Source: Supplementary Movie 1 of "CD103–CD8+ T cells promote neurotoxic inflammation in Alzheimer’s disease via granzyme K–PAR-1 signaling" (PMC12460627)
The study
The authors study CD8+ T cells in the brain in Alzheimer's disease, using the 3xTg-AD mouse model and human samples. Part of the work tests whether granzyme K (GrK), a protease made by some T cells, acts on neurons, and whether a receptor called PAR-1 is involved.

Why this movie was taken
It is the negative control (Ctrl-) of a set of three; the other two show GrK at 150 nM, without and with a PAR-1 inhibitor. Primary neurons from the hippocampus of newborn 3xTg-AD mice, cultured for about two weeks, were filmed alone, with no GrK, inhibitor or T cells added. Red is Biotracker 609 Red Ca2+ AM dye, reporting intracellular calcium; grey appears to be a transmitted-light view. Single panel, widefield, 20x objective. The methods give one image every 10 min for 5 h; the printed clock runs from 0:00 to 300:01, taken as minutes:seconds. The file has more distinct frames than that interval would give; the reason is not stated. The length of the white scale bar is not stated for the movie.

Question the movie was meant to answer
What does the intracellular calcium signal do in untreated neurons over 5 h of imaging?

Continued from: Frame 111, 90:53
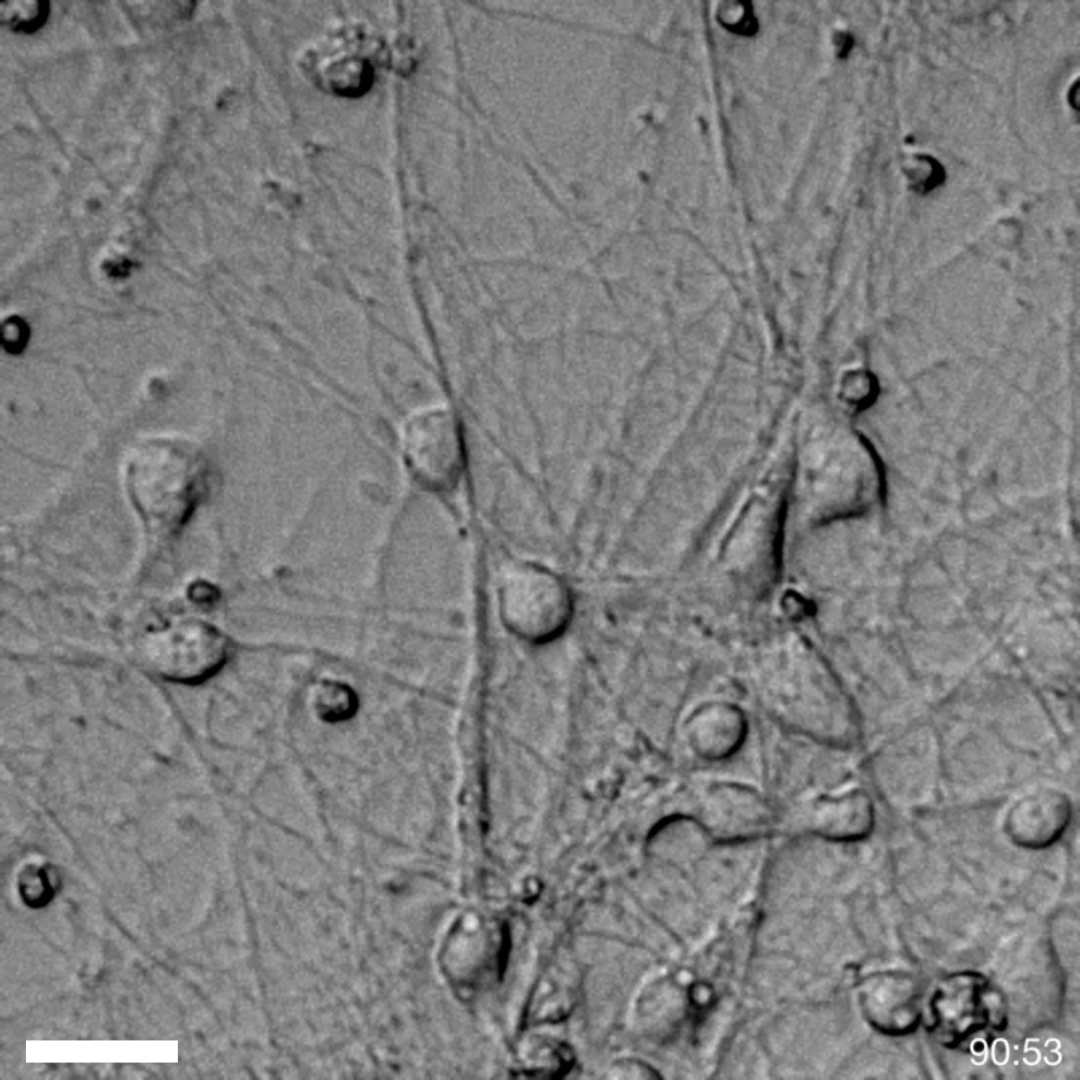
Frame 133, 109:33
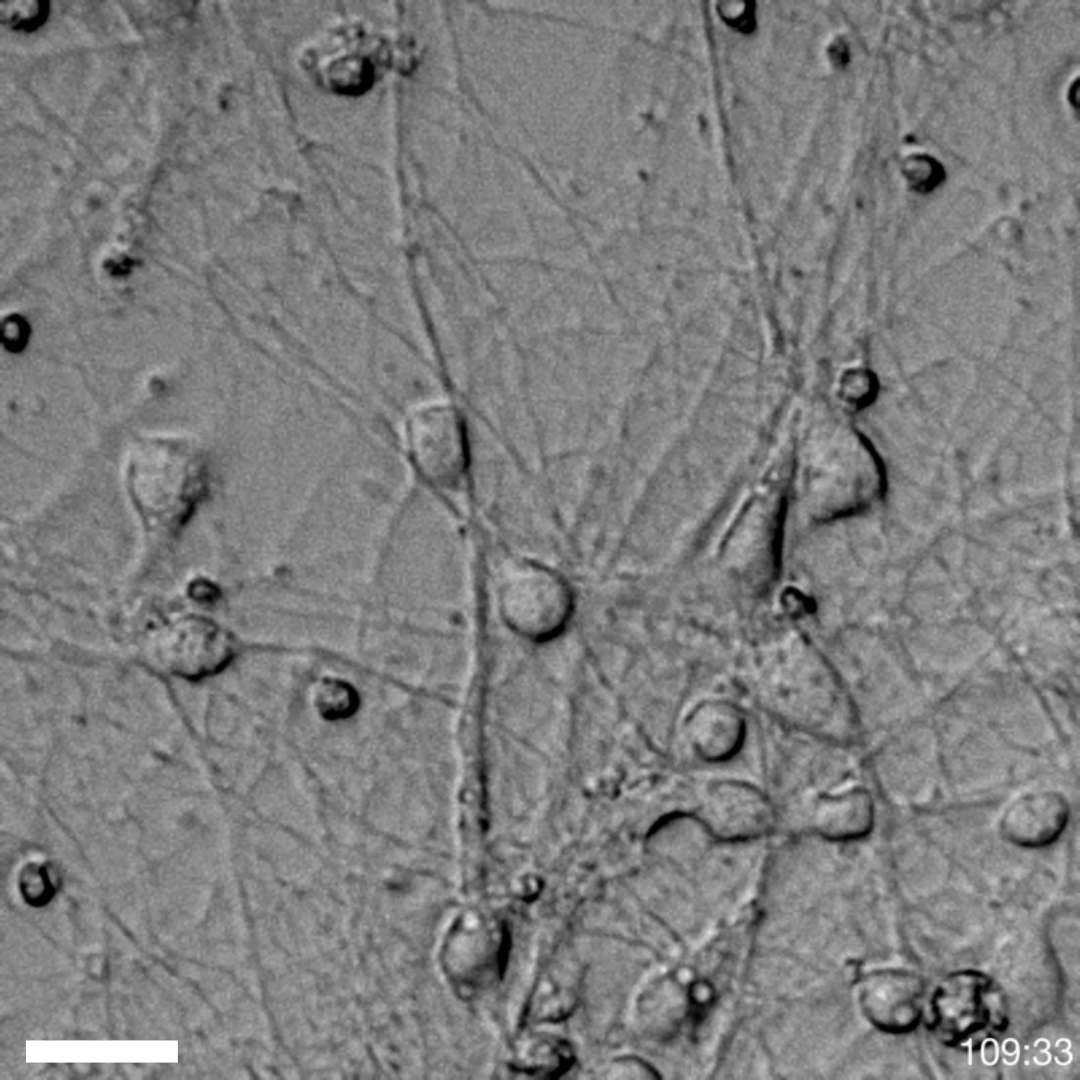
The neurons still keep their calcium low: at nearly 110 min no soma or neurite exceeds the Biotracker threshold, so the continuing shape changes bring no detectable sustained load.

The granular soma on the left shifts slightly along its neurite to the right while the dark body above it barely moves, so this is more than field drift. Its round inclusions remain distinct, and its processes stay attached. The soma at the neurite junction becomes more angular, with a flatter top, probably as pull from its processes outweighs cortical rounding.

By about 103 min, the small soma beside the flat cell develops a curved inner edge on its left side that persists. A membrane fold, an overlying process or a displaced nucleus could produce this, though a focus change is also possible. The arched cell's granular left end does not visibly spread, which weakens the idea of progressive fragmentation. The main neurites remain continuous.

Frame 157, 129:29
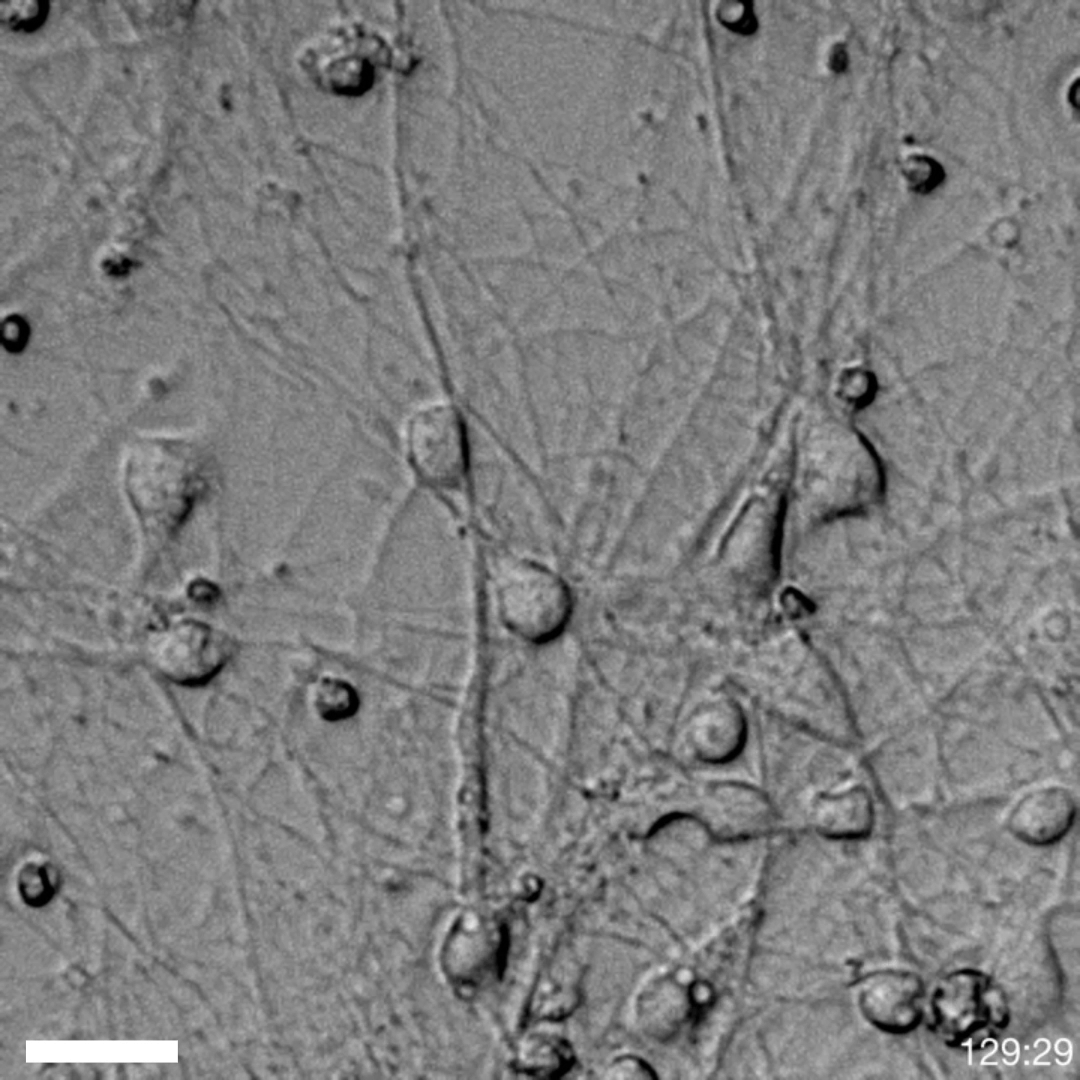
The first structural loss in the network begins at a neurite: the thick, straight process that runs down to the top of the central cluster comes apart at its lower end. Near 120 min its smooth, solid stretch next to the cluster breaks into short granular strands, while the part farther up stays smooth. Local fragmentation, or a bundle splaying as it loses attachment, could do this; other structures keep their sharpness, so focus alone does not explain it. No soma or neurite exceeds the Biotracker threshold at nearly 130 min, so it proceeds without a detectable sustained calcium load, though thin processes hold little dye.

The granular soma on the left becomes rounder and shifts back slightly to the left, making its earlier movement along the neurite look like reversible tension rather than migration. Its right-hand process looks fainter, though without a visible break. The soma near the right edge also rounds up and moves slightly outward.

The small soma beside the flat cell loses its curved inner edge and, near 120 min, shows a small central ring instead, probably a nucleus or nucleolus coming into view. The thick vertical neurite remains continuous.

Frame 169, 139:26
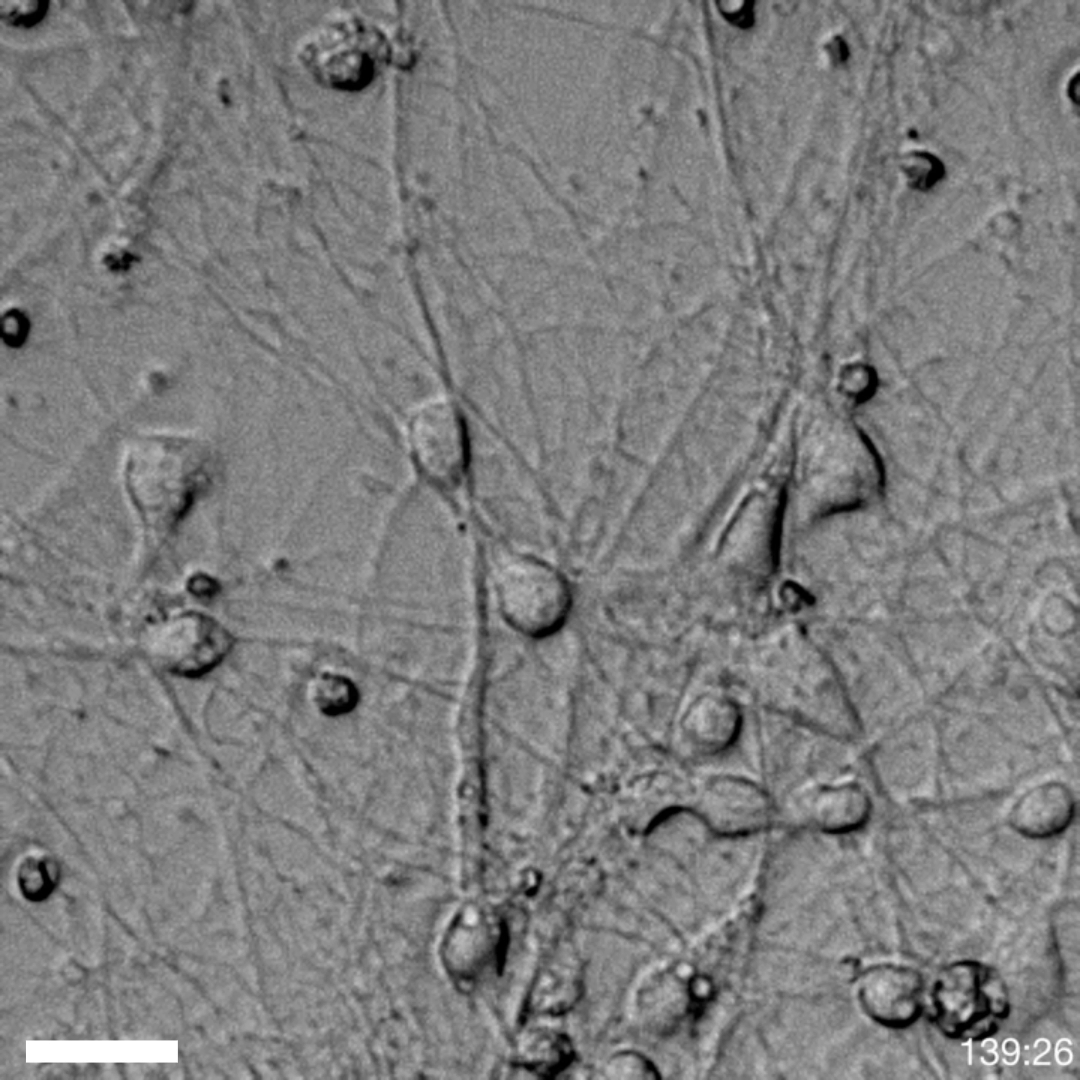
The neurons still keep their calcium low: at about 139 min no soma or neurite exceeds the Biotracker threshold. The visible changes arrive together just after 129:29 and then hold, as expected from one new sampling.

The process above the central cluster loses more of its lower end, where only granular strands now lead into the cluster, while its upper stretch stays smooth and thick. A second sampling in the same direction makes real disassembly of this stretch likelier than a brief change in focus.

The soma at the neurite junction loses its squared lower corners and becomes a rounded oval, so the angular shape it took earlier was reversible. Cortical actomyosin has probably regained the upper hand over pull from its processes. The granular soma on the left does the opposite, stretching again toward its right-hand process, whose attachment is clear once more. This supports fluctuating tension rather than migration. The small soma beside the flat cell becomes slightly narrower and more angular, and its central ring fades. The thick vertical neurite remains continuous.

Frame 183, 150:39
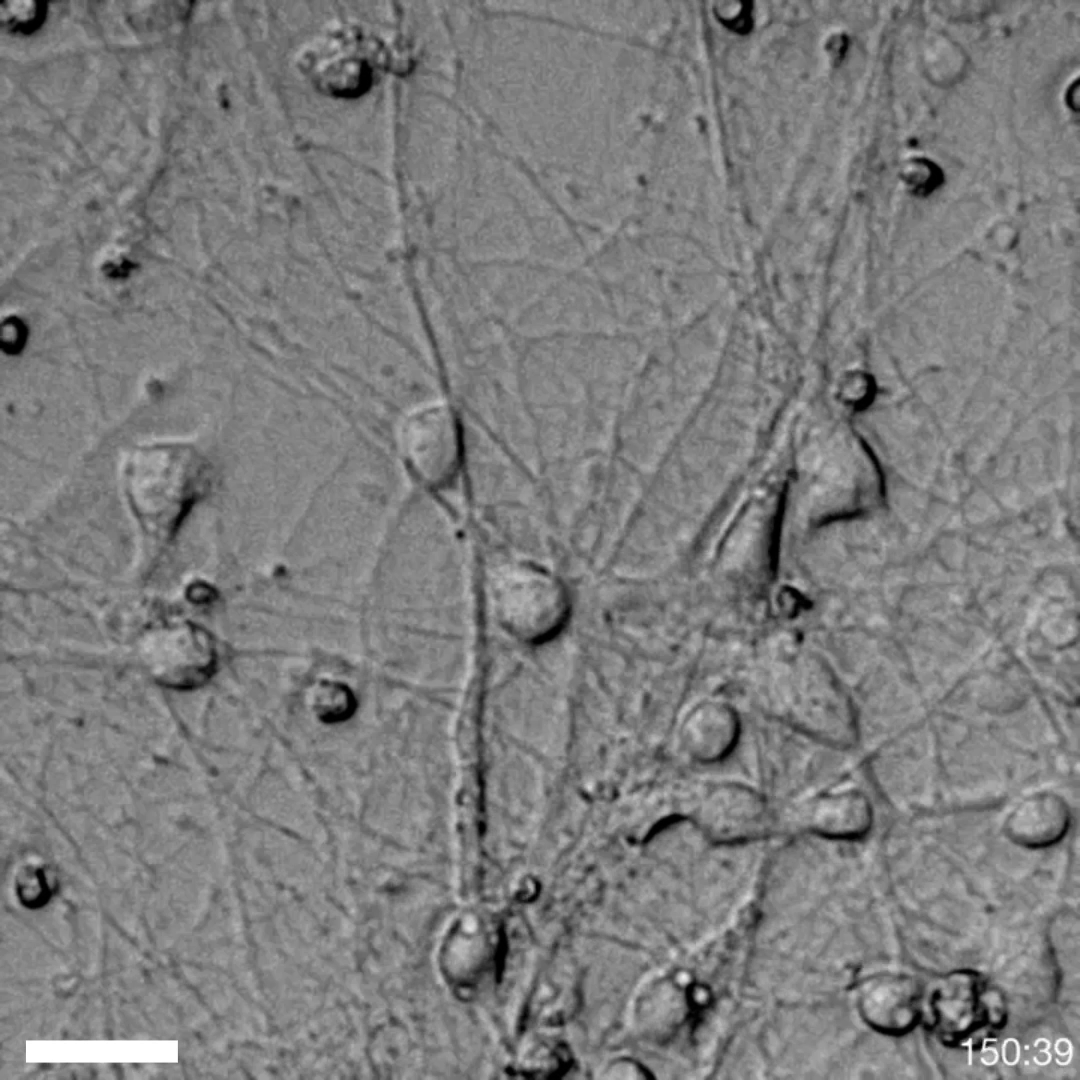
The neurons still keep their calcium low: halfway through the film no soma or neurite exceeds the Biotracker threshold, so neither the AD background nor repeated imaging has produced a detectable sustained load.

The process above the central cluster goes on coming apart from its cluster end upward: by 150 min the lower third is a granular trail and only the upper stretch is still a smooth rod. Fragmentation or unbundling of a neurite fits this one-way course; the cause is not shown.

The granular soma on the left first moves back from its right-hand process, more than the dark body above it moves, and then rounds up by about 150 min. This second return after stretching fits alternating process tension and cortical actomyosin pull better than migration. The flat cell's tapered lower corner becomes blunt over the same two samplings, so its earlier taper was also reversible. Near the top edge, beside the right-hand neurite bundle, a round outline with internal spots becomes clearer and wider at each sampling, probably the nucleus or body of a flat cell, possibly glial, moving or spreading into view. The thick vertical neurite remains continuous.

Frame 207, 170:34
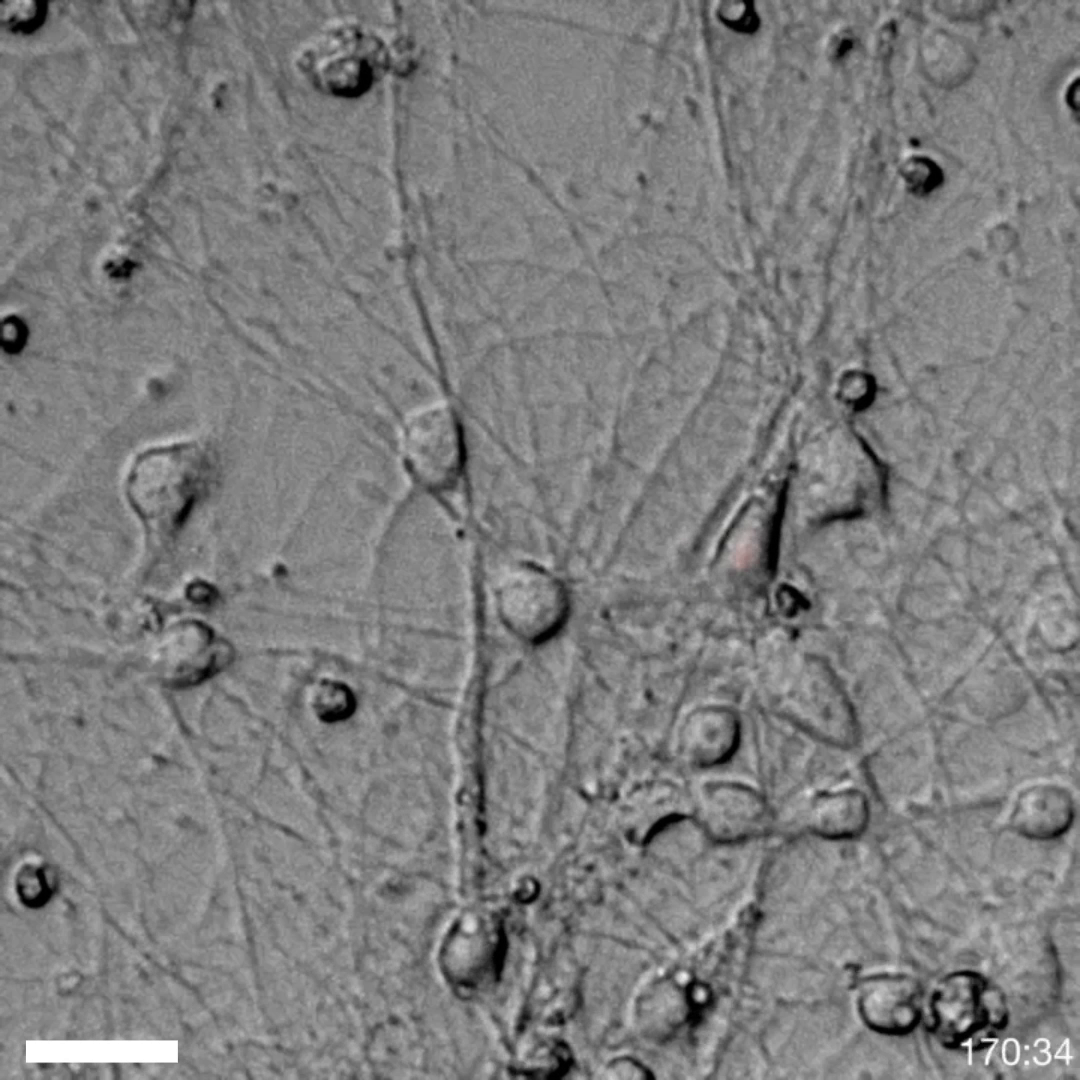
One cell now departs from the quiet baseline: the narrow wedge-shaped cell in the central cluster shows the film's first Biotracker signal, barely detectable near 160 min and clearer at about 170 min. The signal stays within the cell's broad lower part, probably its soma, while every other soma and neurite remains below threshold. Calcium has probably risen in this cell through entry, store release or weakened clearance, without GrK. Two samplings cannot separate a sustained rise from repeated transients, and dye trapped in organelles could also brighten one spot. The cell shows no obvious swelling or blebbing.

This cell tapers up toward the place where the thick process above the cluster has already turned granular, and its own narrow upper end now carries small dark and bright granules. If the failing process belongs to it or contacts it, local neurite damage could have let calcium in or weakened clearance, but the overlap of processes there prevents proof.

Elsewhere, the pear-shaped soma's flat top becomes rounded, the granular soma on the left gains a rounded bulge toward its right-hand process, and the right-edge soma forms a point toward its neurite, all without signal. The thick vertical neurite remains continuous.

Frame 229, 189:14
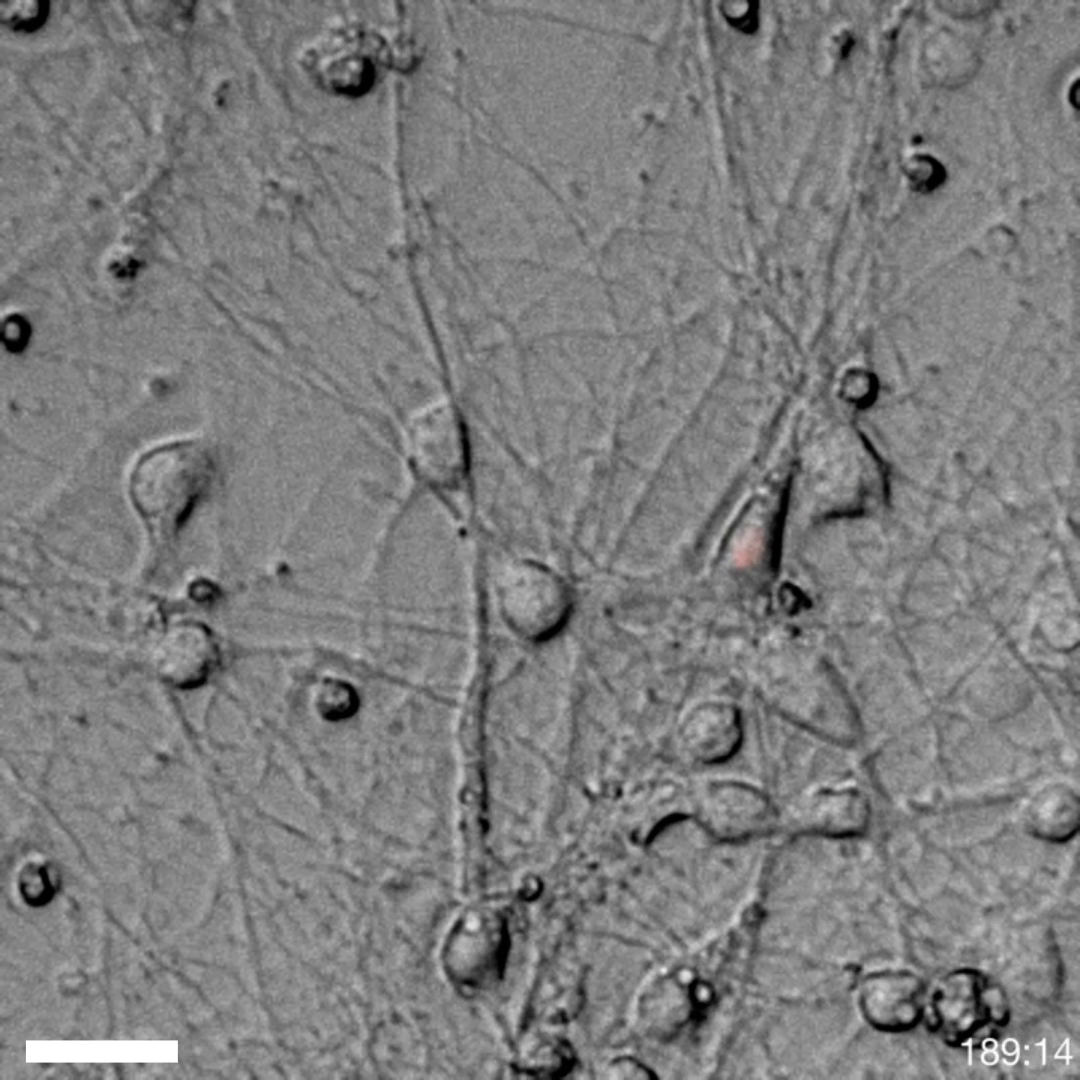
The wedge-shaped cell keeps gaining calcium signal. Its Biotracker signal steps up again between about 179 and 183 min, then holds, making three rising samplings in a row. A sustained or slowly building rise now looks likelier than chance brief transients, perhaps because clearance is lagging behind entry or store release, though repeated bursts or dye accumulating in organelles remain possible. The signal still fills only the broad lower part, and the cell neither swells nor blebs. Its neighbours stay below threshold, so neither a culture-wide calcium rise nor a general gain in dye brightness explains it.

In the same step, the granular soma on the left loses its rightward bulge, and the right-edge soma rounds up and shifts outward beyond the field drift, both again reversing earlier shapes. The small soma beside the flat cell trades its central ring for a granular texture, which could be organelle movement or a focus change. The process above the cluster keeps its smooth upper stretch, now thinner, while its lower end stays granular. The thick vertical neurite remains continuous.

